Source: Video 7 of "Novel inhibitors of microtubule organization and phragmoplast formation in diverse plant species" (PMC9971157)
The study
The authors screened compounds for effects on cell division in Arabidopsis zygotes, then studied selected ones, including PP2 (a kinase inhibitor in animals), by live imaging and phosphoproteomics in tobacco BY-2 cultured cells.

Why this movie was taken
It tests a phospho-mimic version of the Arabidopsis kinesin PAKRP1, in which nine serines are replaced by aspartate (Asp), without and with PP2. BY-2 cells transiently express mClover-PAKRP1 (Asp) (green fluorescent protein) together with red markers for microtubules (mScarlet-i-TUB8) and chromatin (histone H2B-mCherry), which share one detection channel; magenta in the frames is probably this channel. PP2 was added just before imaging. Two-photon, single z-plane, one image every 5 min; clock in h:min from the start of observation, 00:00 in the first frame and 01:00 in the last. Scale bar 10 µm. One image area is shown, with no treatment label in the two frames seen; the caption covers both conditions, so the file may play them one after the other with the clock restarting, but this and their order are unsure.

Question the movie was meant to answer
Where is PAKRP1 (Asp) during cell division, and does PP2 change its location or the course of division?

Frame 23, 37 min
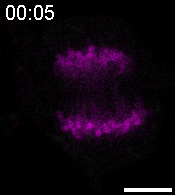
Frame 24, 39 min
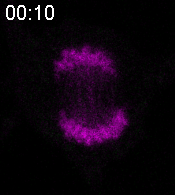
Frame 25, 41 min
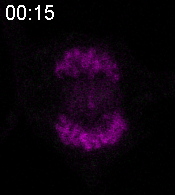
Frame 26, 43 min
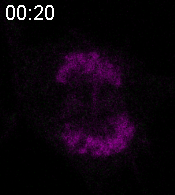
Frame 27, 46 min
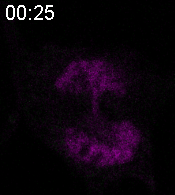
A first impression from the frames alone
Interzone microtubules and PAKRP1 (Asp) gather at the midplane under PP2, then disperse without forming paired arrays. Seen: lengthwise interzone streaks at 00:10 become a midplane-centred tubulin cloud at 00:15, with a broad, faint PAKRP1 (Asp) patch. By 00:20-00:25 both are mostly gone and no kinesin line ever forms. The control goes from a diffuse cloud to a narrow line in one 5 min interval. Known: kinesin-12 motors and MAP65-3 help keep phragmoplast arrays opposed. Inference: PP2 may block the step from loose overlap to a focused bipolar midzone rather than delivery of microtubules or kinesin, and aspartate at nine sites does not bypass that step. This is one cell with weak kinesin signal.

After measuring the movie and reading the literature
PP2 may block kinesin focusing, not arrival
In three of five PP2-treated cells, one per movie, the leftover spindle microtubules drew together at the cell centre and faded, and in three of five a division kinesin made a broad faint cloud there, but in none did it sharpen into the line seen in untreated cells; why is untested.

What would decide the mechanism could not be tested: there are no z-stacks, bleed-through controls or replicate cells, and each condition is one cell per movie.

A plant cell starts its new wall between the separating chromosomes, where leftover spindle microtubules become a two-sided phragmoplast and kinesin-12 sharpens into a line. PP2 stops this. The first reader saw microtubules and phospho-mimic kinesin gather at the midplane, then disperse.

The microtubule sequence is there: side-box red peaks at 00:15 and roughly halves by 00:25. The kinesin patch is faint and essentially one frame of 13. At 00:15 it is 3.3 SD above other boxes, at the cell's brightest spot, though that place was already 1.7 SD up in metaphase. It is about 18 px wide against 5-7 px for the control line. Chromatin, the brightest red, has less green, so bleed-through does not make it.

'Without paired arrays' fails where time resolution allows a check. In Video 4 under PP2, two bundles with a gap approach, merge by 10-11 min and fade by 18 min. Gathering and dispersal is seen in 3 of 5 PP2 cells (main, V4, V5).

A kinesin cloud is seen in 3 of 5 PP2 cells and a line in none. Moss V8 is the only strong case: kinesin excess rises from 6 to 20-25 after anaphase with nearly steady red. V5 is equivocal: the excess rises from 3-4 to 9.5, but at matched red green is flat, while its control rises. V4 has an excess near 1 and V6 none. These two count against a general claim.

The source paper reports the microtubule half, 'abnormally concentrated in the cell center', with this cell in Fig S8B and the merging bundles in Fig 3C. It also reports that Asp fails to help. It says PAKRP1 and PAKRP1L 'did not accumulate'; for moss, only that strong midzone accumulation disappeared. The nearest outside results are unfocused TIO in kin-12a/b, in a paper suggesting PP2 may block TIO, and diffuse MAP65-3 in aurora mutants. What is left as new is residual diffuse kinesin under PP2, clear in one moss cell.

The idea that PP2 acts after delivery is possible, not shown: about 0.45 that weak unfocused association occurs, 0.3 for the wider claim that arrival and focusing are uncoupled. Passive binding to dense microtubules, or near-complete loss of recruitment in BY-2, remain open. To decide: z-stacks every 20-30 s with MAP65-3 and single-colour kinesin, many cells, matched expression.

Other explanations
1) Recruitment itself is largely abolished (authors' reading), with the patch here being noise or volume: for, V4, V6, flat matched-red V5, one-frame patch; against, V8 and the position and timing here. 0.3. 2) Passive low-affinity kinesin binding to dense microtubules, not midzone recruitment: for, V5 green follows red and is flat at matched red; against, moss rises at nearly steady red. It may explain the BY-2 patches even if the best reading holds for moss; 0.2 as the whole account. 3) Intact phragmoplast outside the plane: no ring, edge signal or line by 01:00 here, but no z-stack; 0.05. 4) Low expression hides a line: green is about 60% of control overall, and a line of the control's relative contrast should be visible; moss is not dim; 0.05 as the main cause. 5) A chromatin strand makes the midplane red: contributes to the centre, but the side boxes rise too.

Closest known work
PMC9971157 (source, opened): nearest; same cell, microtubules concentrating, no phragmoplast, Asp failure. Left as new: only the residual diffuse kinesin, clear in 1 moss cell. PMC13323771 (opened at passages): TIO kinase is less focused at the midzone in kin-12a/b; suggests PP2 may block TIO; differs in looking at the kinase in a mutant, not the kinesin under PP2. PMC11074315 (opened at passages): MAP65-3 is diffuse in the aurora mutant, Kinesin-12A behaves similarly, phospho-mimic MAP65-3 behaves normally; differs in that a phragmoplast forms. PMC6747500 (review, opened at passages): MAP65-3 arrives before PAKRP1 and is needed to keep it at the midzone.

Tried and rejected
Bleed-through: rejected for frame 25, unlikely in moss because red is steady, not excluded in V5. Bleaching: whole-frame green steady at 2.0-2.6 in the PP2 part. Moss Gaussian fits: many hit the FWHM bound of 106 px in red and in the free-angle search, so the moss PP2 widths (45-68 px along one fixed direction) are only rough; the absence of a line rests on the images and on the small sd in the mask. Chromatin segmentation failed in several V6 frames, so V6 rests partly on pictures. Moss measurement output was cut off after frame 160.

